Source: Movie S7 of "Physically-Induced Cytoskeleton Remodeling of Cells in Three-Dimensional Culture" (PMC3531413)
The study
The authors grow chicken embryo fibroblasts for three days in ring-shaped collagen tissue constructs, mount these on a stretcher over a confocal microscope, apply a rapid stretch, hold the length fixed for 30 min, and ask how cell shape and the actin cytoskeleton behave.

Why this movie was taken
It follows one cell at the larger of two stretch levels, about 10% locally (a 30% stretch of the whole construct); Movie S6 shows its response to the earlier 5% stretch. The stretch direction is vertical. Red is mCherry-LifeAct, which labels F-actin; only 5–10% of cells carry it, so unlabelled neighbours and the collagen are not seen. Single panel, 20X objective, collapsed confocal z-stacks. Stacks were taken every 5 min, the first about 2 min after stretch; the movie has far more frames than this implies, so some may be interpolated. No clock or scale bar is visible, and whether a pre-stretch image is included is not stated.

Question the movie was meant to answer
Do the cell's shape, its processes and its F-actin change while stretch is held, and if so where and in which directions relative to the stretch?

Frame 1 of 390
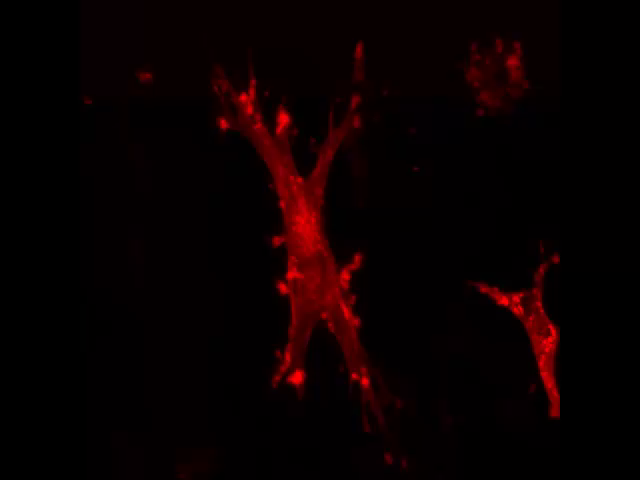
This fibroblast lives inside a collagen gel, where it grips fibres through integrin adhesions at the ends of its processes and pulls on them with actomyosin. A sudden stretch held at fixed length loads the actin network and its anchorages together. In isolated smooth muscle cells, a transient 10% stretch roughly halves F-actin, which recovers within 5 min [PMC2917357]; the experiment asks which parts of a cell in three dimensions lose or rebuild actin under a held stretch, and along which axis.

This frame almost certainly follows the larger stretch. Matrix marks around the cell lie 11–22% farther apart along the stretch axis, and about 10% closer across it, than at the end of the same cell's 5% hold in Movie S6. The cell is also more slender (aspect ratio about 3.3 against 2.4), and a chain of actin knobs stands where that movie ended with a webbed sideways process.

A forked pair of processes at each end should carry much of the load. LifeAct shows F-actin throughout the body, with faint lengthwise streaks that are probably bundles, and dense patches near process tips and in short knobs along the flanks. Similar patches occur in an unstretched cell (Movie S2), where the authors call them F-actin reservoirs, so their presence is not itself a stretch response. The cell looks well spread and probably anchored, with no obvious actin collapse.

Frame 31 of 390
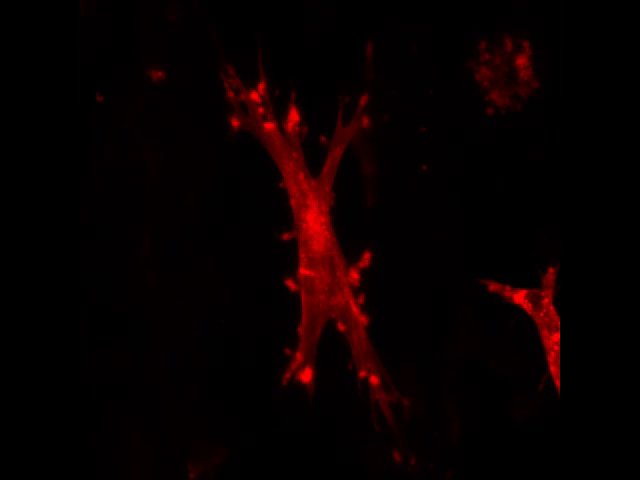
Over one sampling interval, the fibroblast keeps its forked shape and lengthwise alignment but redistributes F-actin at its margins. The distance between its far tips is essentially unchanged, and the cell, its neighbours and the loose labelled specks all shift sideways together, so the construct drifted rather than the cell migrating. Matrix marks keep their spacing along the stretch axis to about 1%, as expected if length is already being held.

Actin changed locally. The far end of one upper process dimmed to about a third beyond its last bright patch but remains as a faint trace, while the other upper process gained a compact actin patch behind its tip. One flank knob shrank, and an irregular cluster at the cell edge now forms a short bar across the stretch axis. This probably reflects actin turnover in small protrusions, with partial withdrawal or thinning of that distal extension, though slipping out of the z-stack could also dim it. The body's actin persists, with no sign of collapse. The change appears in one step, so its order is unresolved.

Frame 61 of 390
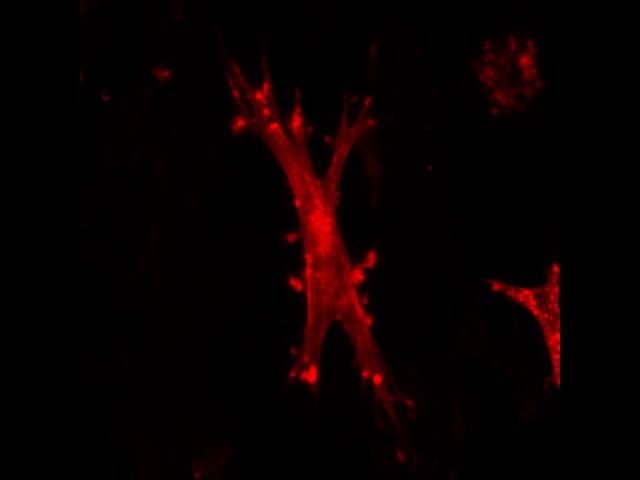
The fibroblast holds its length and lengthwise alignment while it turns over F-actin at its margins, and this interval's clearest change favours the stretch axis. The transverse actin bar noted earlier is almost gone; along the same flank, LifeAct now marks a thin, nearly continuous line running toward the lower process. Tension-aligned bundling of cortical actin could produce this, though disassembly of the bar and separate assembly of the line, or a slight change in focus, would look similar.

Small protrusions are remodelled individually: the compact patch behind one upper tip has shrunk to a faint side spur, the knob inside the lower fork has faded, and a knob on the outer edge of the other upper process has grown. The larger flank knobs stay at their sites, so some protrusions outlast a sampling interval while others do not.

The cell and its neighbours again shift together, which is drift. With gains and losses both present, the frames show no overall actin collapse or clear net reinforcement.

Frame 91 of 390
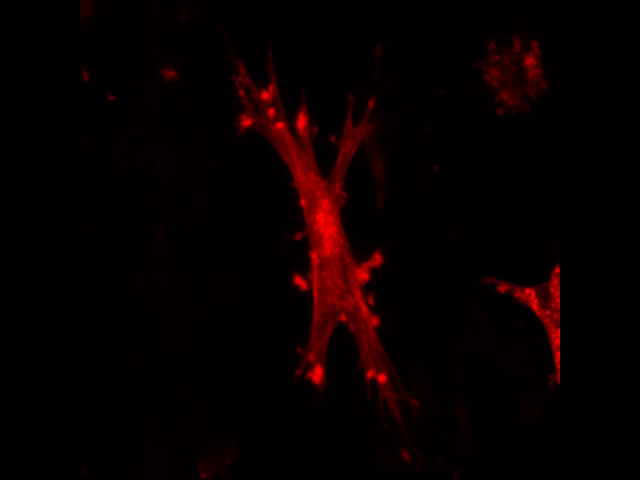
The fibroblast continues to remodel its edge while holding its stretched length, and this interval's losses fall mainly on sideways structures. The last spot of the transverse bar has dimmed to a faint trace, while the lengthwise actin line along that flank remains. The upper knob on the same flank has shrunk to a faint stub, and sideways twigs near one upper tip and one lower tip have dimmed. The two larger flank protrusions persist, one on each side, so withdrawal is selective.

F-actin also gathers locally: a small patch has brightened in the crotch of the lower fork, and adjoining patches in one upper process now look like a single compact spot. These could be sites of new assembly or merging of existing actin, perhaps near matrix contacts, but LifeAct does not identify adhesions.

The mid-body actin is no brighter overall, though it looks slightly more compact, a change small enough for focus to explain. Apart from shared drift, the end processes stay in place, so the cell probably remains anchored.

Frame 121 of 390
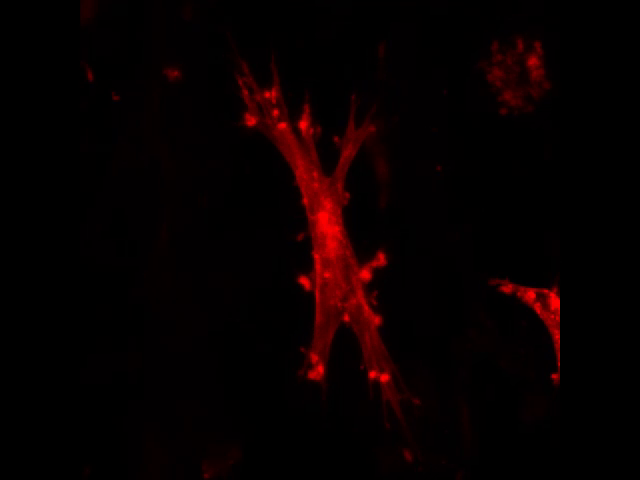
The fibroblast keeps its stretched length but becomes slimmer, as its upper fork loses its most oblique tip. The outermost twig of the forked upper process loses its bright tip in this step and thins to a faint strand, while a spot appears near its base. The cell's overall width across its long axis falls by about 6%, partly through this loss. Withdrawal of the twig, or disassembly of its actin with the membrane left behind, would look the same.

Elsewhere F-actin turns over without net loss. In the main upper process a patch breaks into smaller pieces, and the shorter lower process reshapes its end patch without losing its place. New puncta appear lower in the body and near the lower fork, one of them at the site of the former transverse bar, so that site can regain actin after dimming. A lengthwise streak looks sharper toward the longer lower process. The mid-body level is essentially steady.

Both large flank protrusions persist, so sideways losses remain selective. Continued turnover at lower ends that hold their position suggests that those anchorages are still bearing load.

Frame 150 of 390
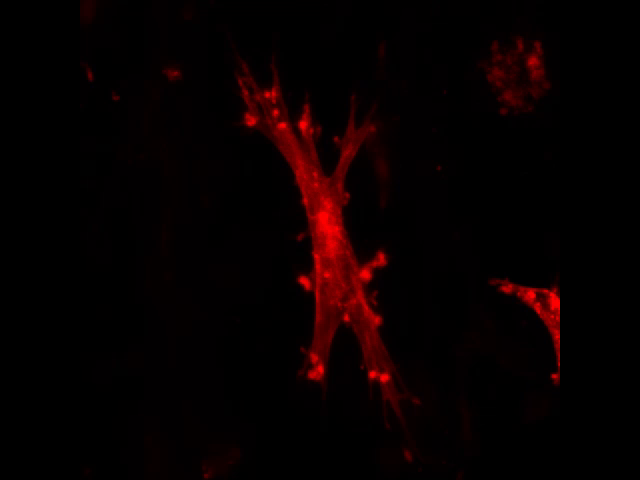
The fibroblast shows no resolvable change in shape or F-actin over this interval. Its forked ends, mid-body actin, both large flank protrusions and even the smallest puncta and twigs match the previous frame, and the neighbouring cells are equally unchanged. Small protrusions turned over in every earlier interval, so a sudden arrest of the whole field is unlikely. More probably, these frames repeat one confocal stack, and the match should not be read as the cytoskeleton having settled or stiffened.

The state of the cell therefore remains as last described: lengthwise and probably still anchored, with sideways structures reduced but not gone and the upper fork trimmed of its most oblique tip. If each earlier step of about 30 frames was a new stack, 390 frames would hold about 13, more than the seven that a 30-min hold sampled every 5 min allows. Movie S6, of the earlier hold, has exactly seven. The 5-min interval is therefore uncertain here, and turnover rates cannot be read from it.

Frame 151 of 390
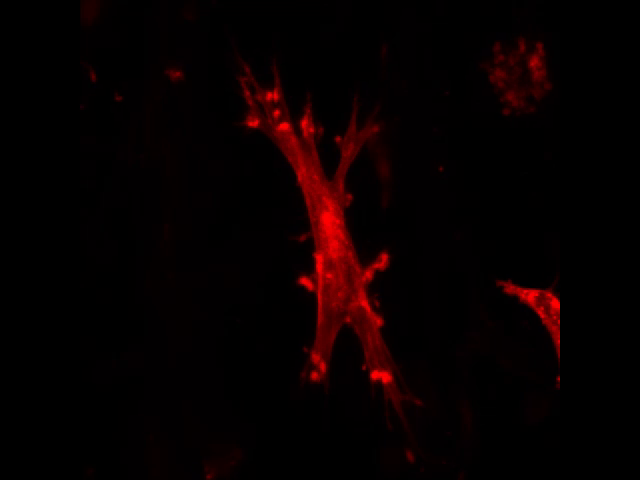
The fibroblast resumes F-actin turnover in a single step. This supports reading the previous stillness as one repeated stack, not a cytoskeletal arrest.

F-actin has thickened along both edges of the lower body: LifeAct brightens as a short lengthwise segment beside one large flank protrusion, and by about a tenth as a streak leading into the longer lower process on the opposite side. There, the other large protrusion has lost most of its bright basal knob but keeps its stalk and tip. Actin from the knob could have been drawn into the cortex, but separate disassembly and assembly would look the same. The lower fork's crotch patch fades, while a thin sideways twig lengthens, so sideways structures are not simply being lost.

Mid-body actin now looks more drawn out along the cell, reaching slightly further toward the lower body. End patches rearrange without retreating beyond shared drift, so the anchorages probably hold. The branched neighbour also remodels its tip, so turnover is not unique to this cell.

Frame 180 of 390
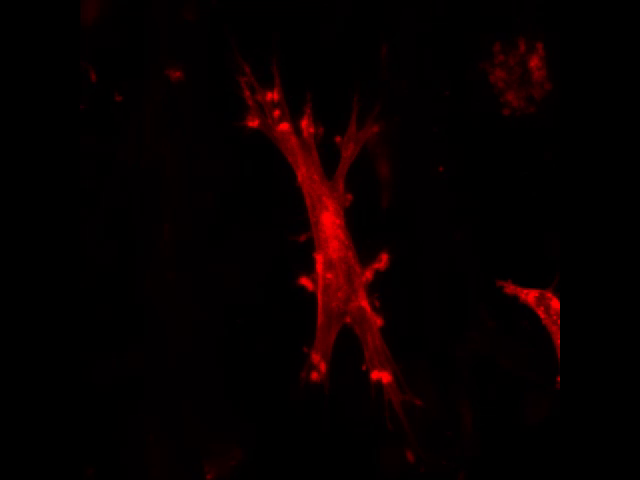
The fibroblast shows no resolvable change in shape or F-actin, and nothing moves at any point in the interval. The end patches, mid-body actin, lengthwise edge streaks, both large flank protrusions and the thin sideways twig all match the previous frame, as do the branched and rounded neighbours. Since this cell remodelled small protrusions between all the earlier distinct stacks, this is almost certainly the same stack held on screen again, so it shows neither that the cytoskeleton has settled nor that its anchorages have strengthened.

The identical runs on either side of the last single-step change support a pattern of about 30 frames per stack, making this the sixth state of the cell. Each step therefore compares two separate snapshots, and protrusions that form and vanish between them would be missed. The cell's state stands as last described: lengthwise, probably still anchored, with actin along its lower edges and some sideways protrusions remaining.

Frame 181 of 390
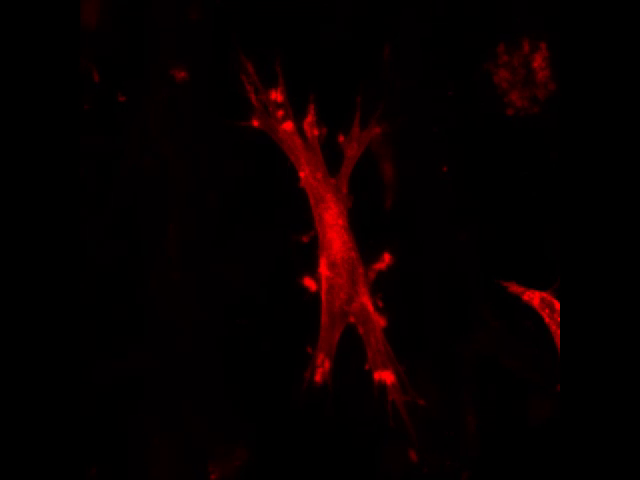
The fibroblast again remodels F-actin in one step while its body and main processes keep their length and direction. The losses now fall at the bases of its sideways protrusions. Beside the body, LifeAct dims at the foot of one large protrusion, continuing its earlier basal loss, while its outer stalk and tip stay bright. The opposite protrusion becomes a compact patch with almost no labelled neck. Actin at their roots is probably being disassembled or drawn into the cortex while the outer parts persist. Whether the membrane still connects them cannot be seen.

The knob below the forked upper process fades to a stub, but a new spot appears on the opposite upper edge, so sideways loss remains incomplete. One upper end patch contracts to a spot bearing a fine sideways spike, and the faintest distal extensions dim. Mid-body actin is more diffuse and lengthwise, and the lower edge streaks persist. This looks like selective turnover, not collapse.

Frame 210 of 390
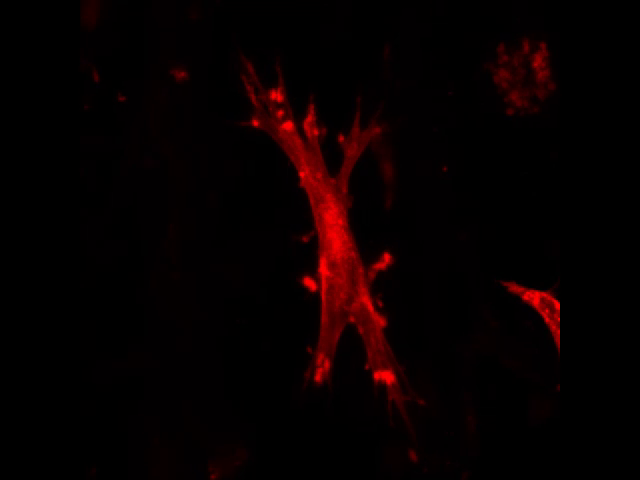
The fibroblast shows no resolvable change in shape or F-actin over this interval. Its end patches, fine sideways spike, lower edge streaks and both large flank protrusions with their dim bases all match the previous frame, and so do its neighbours. This is almost certainly the seventh stack held on screen, so the weakly labelled protrusion roots still rest on one snapshot, and their persistence here is no evidence of stable detachment or of a settled cytoskeleton.

The cell therefore remains lengthwise and probably anchored, with selective loss of sideways actin but no collapse. If the stacks really are 5 min apart and began about 2 min after stretch, this one would fall near 32 min, around the end of the stated hold. Any further distinct stacks would mean either faster sampling or imaging beyond 30 min, so later changes cannot yet be assigned securely to the hold.

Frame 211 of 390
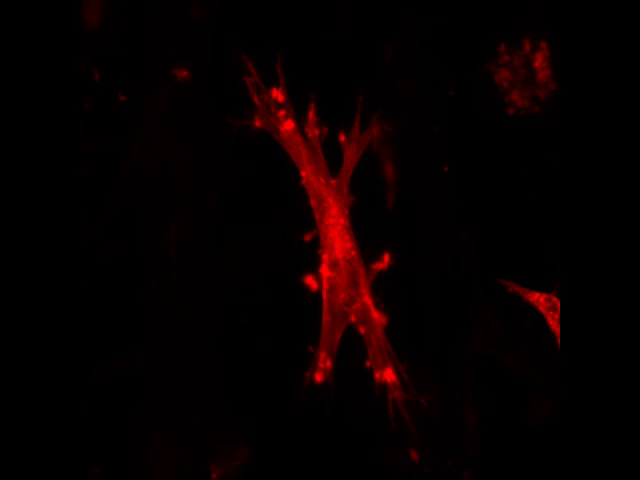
The fibroblast remodels F-actin in another single step, the eighth distinct state, while its length, forks and alignment hold. Change is again confined to small structures. The actin patch in the longer lower process condenses from a transverse bar into a brighter spot on its outer side, and the shorter process's patch breaks into puncta. These shifts at ends that stay in place suggest actin turnover around anchorages that are probably still loaded.

Sideways structures both gain and lose actin. A small upper-flank protrusion brightens, a spot appears along the inner edge of the lower fork, and the fine spike at one upper end lengthens as its basal spot dims. Meanwhile, a faint flank speck and a tip spot on the other upper process fade. Both large protrusions persist at their sites. One keeps a dim stalk reaching the body, which argues against its detachment; the other's neck remains unresolved. The lower edge streaks persist, so selective turnover still fits better than collapse or wholesale sideways withdrawal.

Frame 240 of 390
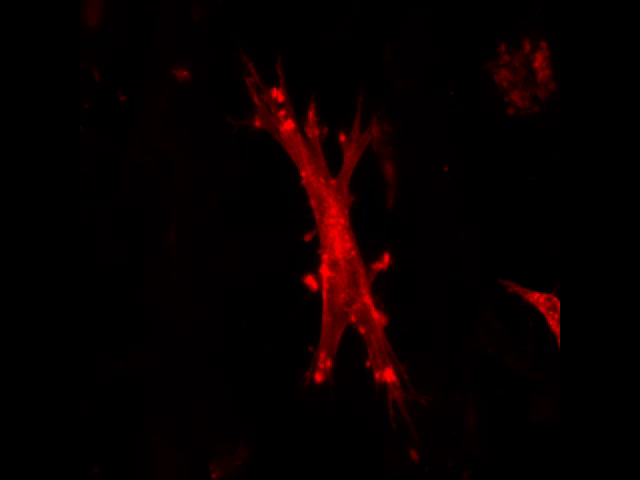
The fibroblast shows no resolvable change in shape or F-actin over this interval. The condensed patch in the longer lower process, the puncta in the shorter one, the fine sideways spike at the upper end and both large flank protrusions all match the previous frame, as do the neighbouring cells. Because this cell has remodelled its small protrusions between every pair of distinct stacks, this is almost certainly the eighth stack held on screen, and it says nothing about whether turnover has slowed or the anchorages have strengthened.

The cell's state therefore stands as last described: lengthwise, probably still anchored and under load, with actin turning over selectively at its margins. At 5-min spacing from about 2 min after stretch, this stack would fall near 37 min, beyond the stated hold, so either the sampling was faster or imaging ran longer. The time course of the remodelling remains uncertain.

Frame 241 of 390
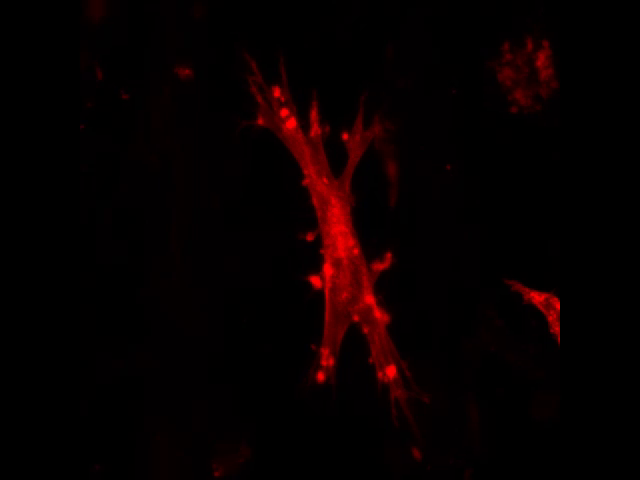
The fibroblast consolidates F-actin into compact, rounded foci, while its length, forks and alignment hold. In the main upper process, the paired patch nearest the tip shrinks to a single spot, and two small puncta behind it are replaced by one bright spot. The longer lower process's end patch also tightens, continuing its earlier condensation, and spots brighten along one side of the body. Actomyosin clustering or local assembly could do this, perhaps near matrix contacts, though slightly sharper focus would also make foci look rounder.

Sideways structures remain active. On one flank, the large protrusion and the smaller one above it both gain faint outward spikes, and a nearby knob reshapes into a stub. The opposite large protrusion becomes thinner and more hooked, and the upper fork's crotch spots fade. Late outward extension argues against one-way withdrawal across the stretch axis. The lengthwise edge streaks and end positions persist beyond shared drift, so the cell probably stays anchored.

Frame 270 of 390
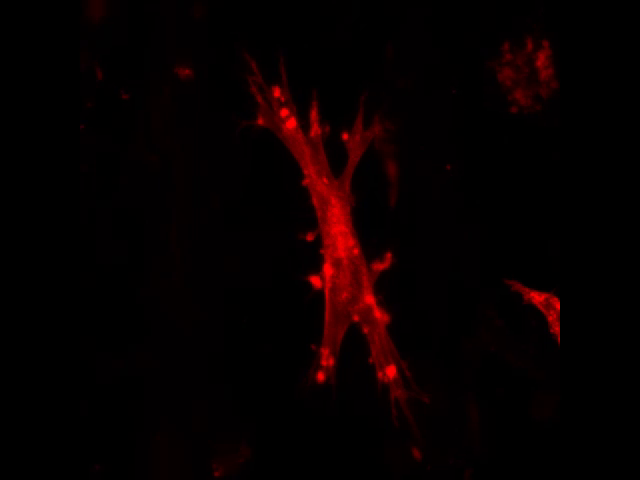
The fibroblast shows no resolvable change in shape or F-actin over this interval. The rounded foci in the main upper process, the tight patch in the longer lower process, the faint outward spikes on the flank protrusions and the hooked protrusion opposite all match the previous frame, as do the neighbouring cells. Because the cell has remodelled small protrusions between every pair of distinct stacks so far, this is almost certainly the ninth stack held on screen, not a pause in turnover.

The gathering of actin into compact foci and the late sideways spikes therefore still rest on one snapshot. If the next stack keeps the foci in place, clustering or local assembly would become more likely than a momentary gain in focus. For now the cell remains lengthwise and probably anchored, with its actin network intact and its margins turning over selectively.

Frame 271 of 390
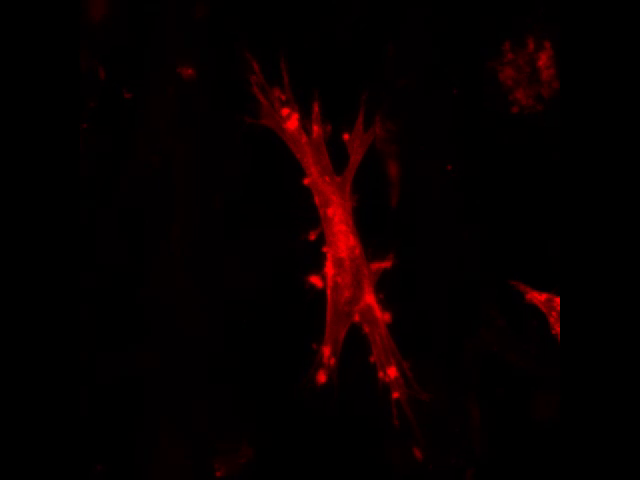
The fibroblast keeps some of its rounded F-actin foci and dismantles others, while its length and forks hold. In the main upper process, the focus nearest the tip fades to a weak patch, and the patch at the base of the outer sideways spike drops below half its brightness though the spike itself remains. The two foci farther back persist and now nearly fuse; the longer lower process keeps its end patch and gains a spot farther out. Persistence across two stacks makes local actin clustering or assembly more likely than a momentary gain in focus, though individual foci are still short-lived.

Sideways protrusions remain dynamic. The hooked flank protrusion straightens into a bar across the stretch axis, joined to the body by a labelled base. Opposite it, the smaller protrusion loses its outward spike but shows a clearer stalk, and a stub higher up rounds into a compact knob. A bright spot on the body edge spreads lengthwise, possibly as actin joins the cortical streak. Turnover therefore continues along both axes, without collapse or obvious loss of anchorage.

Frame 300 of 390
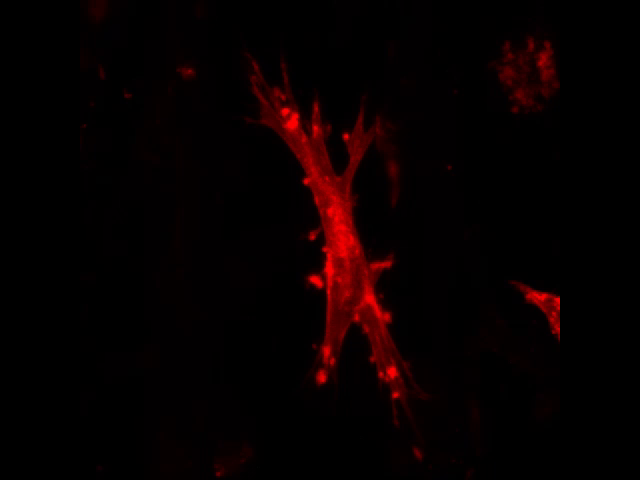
The fibroblast shows no resolvable change in shape or F-actin over this interval. The nearly fused foci in the main upper process, the end patch and outer spot in the longer lower process, the flank protrusion lying across the stretch axis and the stalked protrusions opposite all match the previous frame, as do the neighbouring cells. Because small protrusions have been remodelled between every pair of distinct stacks, this is almost certainly the tenth stack held on screen, not a stabilised cytoskeleton.

The straightened sideways bar and its labelled base therefore still rest on one snapshot, so whether that protrusion has been reinforced or is only passing through this shape remains open. The cell's state stands as last described: lengthwise, probably still anchored at both ends, with its actin network intact and its margins remodelling along both axes.

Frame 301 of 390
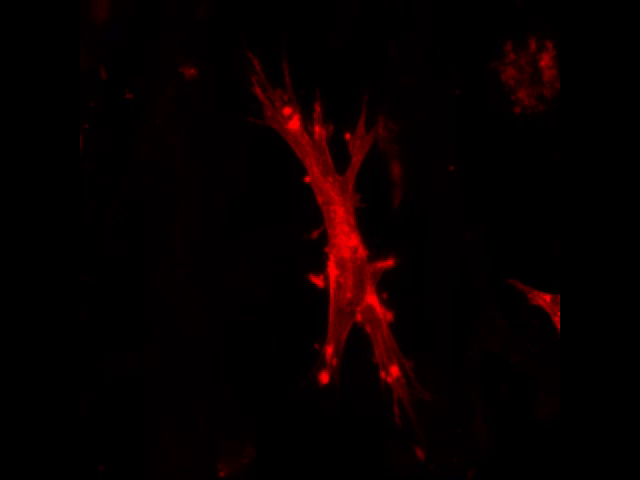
The fibroblast keeps its sideways bar but dismantles several smaller F-actin structures in this eleventh distinct state. The bar has lasted across two stacks, so it is more than a passing shape. It has lost its angled tip and become a straighter rod, while its foot looks dimmer and its labelled web still reaches the body. On the opposite flank, the smaller protrusion loses most of its bright head but keeps its stalk, and the larger one becomes more ragged.

At the ends, the longer lower process loses the outer spot gained one stack earlier and a knob on its inner edge, while its main patch stays. The nearly fused upper foci separate again, so they had probably not merged stably. Mid-body actin extends toward the lower body and reaches its edge, with faint lengthwise streaks below, perhaps through local reorganisation or a focus change. Length and end positions hold beyond shared drift, so anchorage probably persists.

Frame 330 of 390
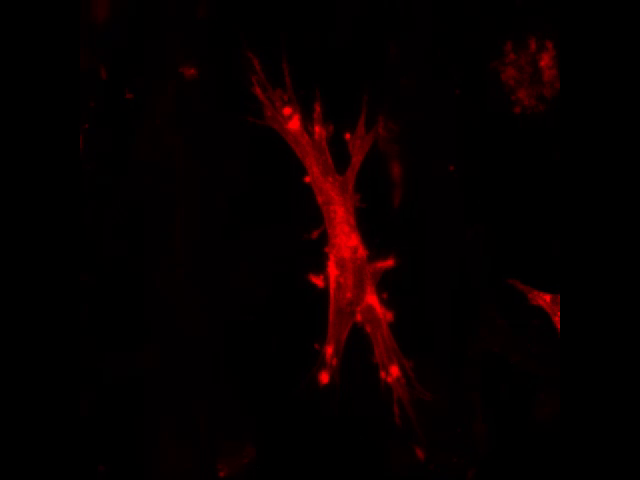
The fibroblast shows no resolvable change in shape or F-actin over this interval. The separated foci in the main upper process, the straight sideways rod, the dimmed stalked protrusion opposite and the end patches of both lower processes all match the previous frame, as do the neighbouring cells. Because this cell has remodelled small protrusions between every pair of distinct stacks, this is almost certainly the eleventh stack held on screen, so it says nothing about whether turnover is slowing.

The separation of the upper foci therefore still rests on one snapshot, whereas the sideways rod is supported by two. The spread of mid-body actin toward the lower body has firmer support, since the centre of that bright zone has crept the same way over several stacks; a momentary focus change does not explain such a drift well. The cell's state stands as last described: lengthwise, probably still anchored at both ends, with an intact actin network and at least one protrusion that has outlasted its neighbours while pointing across the stretch axis.

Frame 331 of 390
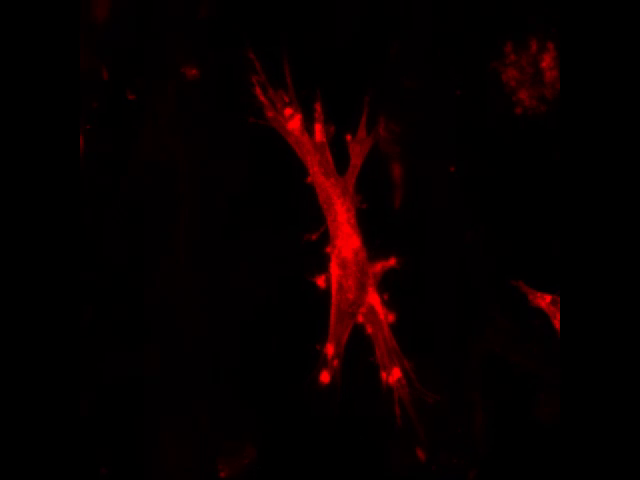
The fibroblast rebuilds its sideways rod instead of withdrawing it, while its length, forks and end positions hold beyond shared drift. In this twelfth distinct state, LifeAct brightens at the rod's formerly dim foot by about a quarter, and the shaft becomes kinked with a knobbed tip. The rounded neighbour is also about 6% brighter in this stack, so part of that gain is probably imaging. This third successive appearance argues against progressive detachment, and F-actin is probably turning over along a protrusion that itself persists.

Opposite it, the larger flank protrusion gathers from a ragged oblique patch into a compact wedge with a faint outward spike, its neck still unresolved. The smaller protrusion thins, and the knob higher on that flank fades to a stub, so sideways remodelling remains selective.

Mid-body actin looks brighter by about a tenth, much of which the shared brightening could explain; its centre has not moved back, so the earlier shift toward the lower body is retained. In the short middle upper process, actin condenses into a lengthwise bar, and puncta in the longer lower process merge into an oblique patch. Anchorage probably persists.

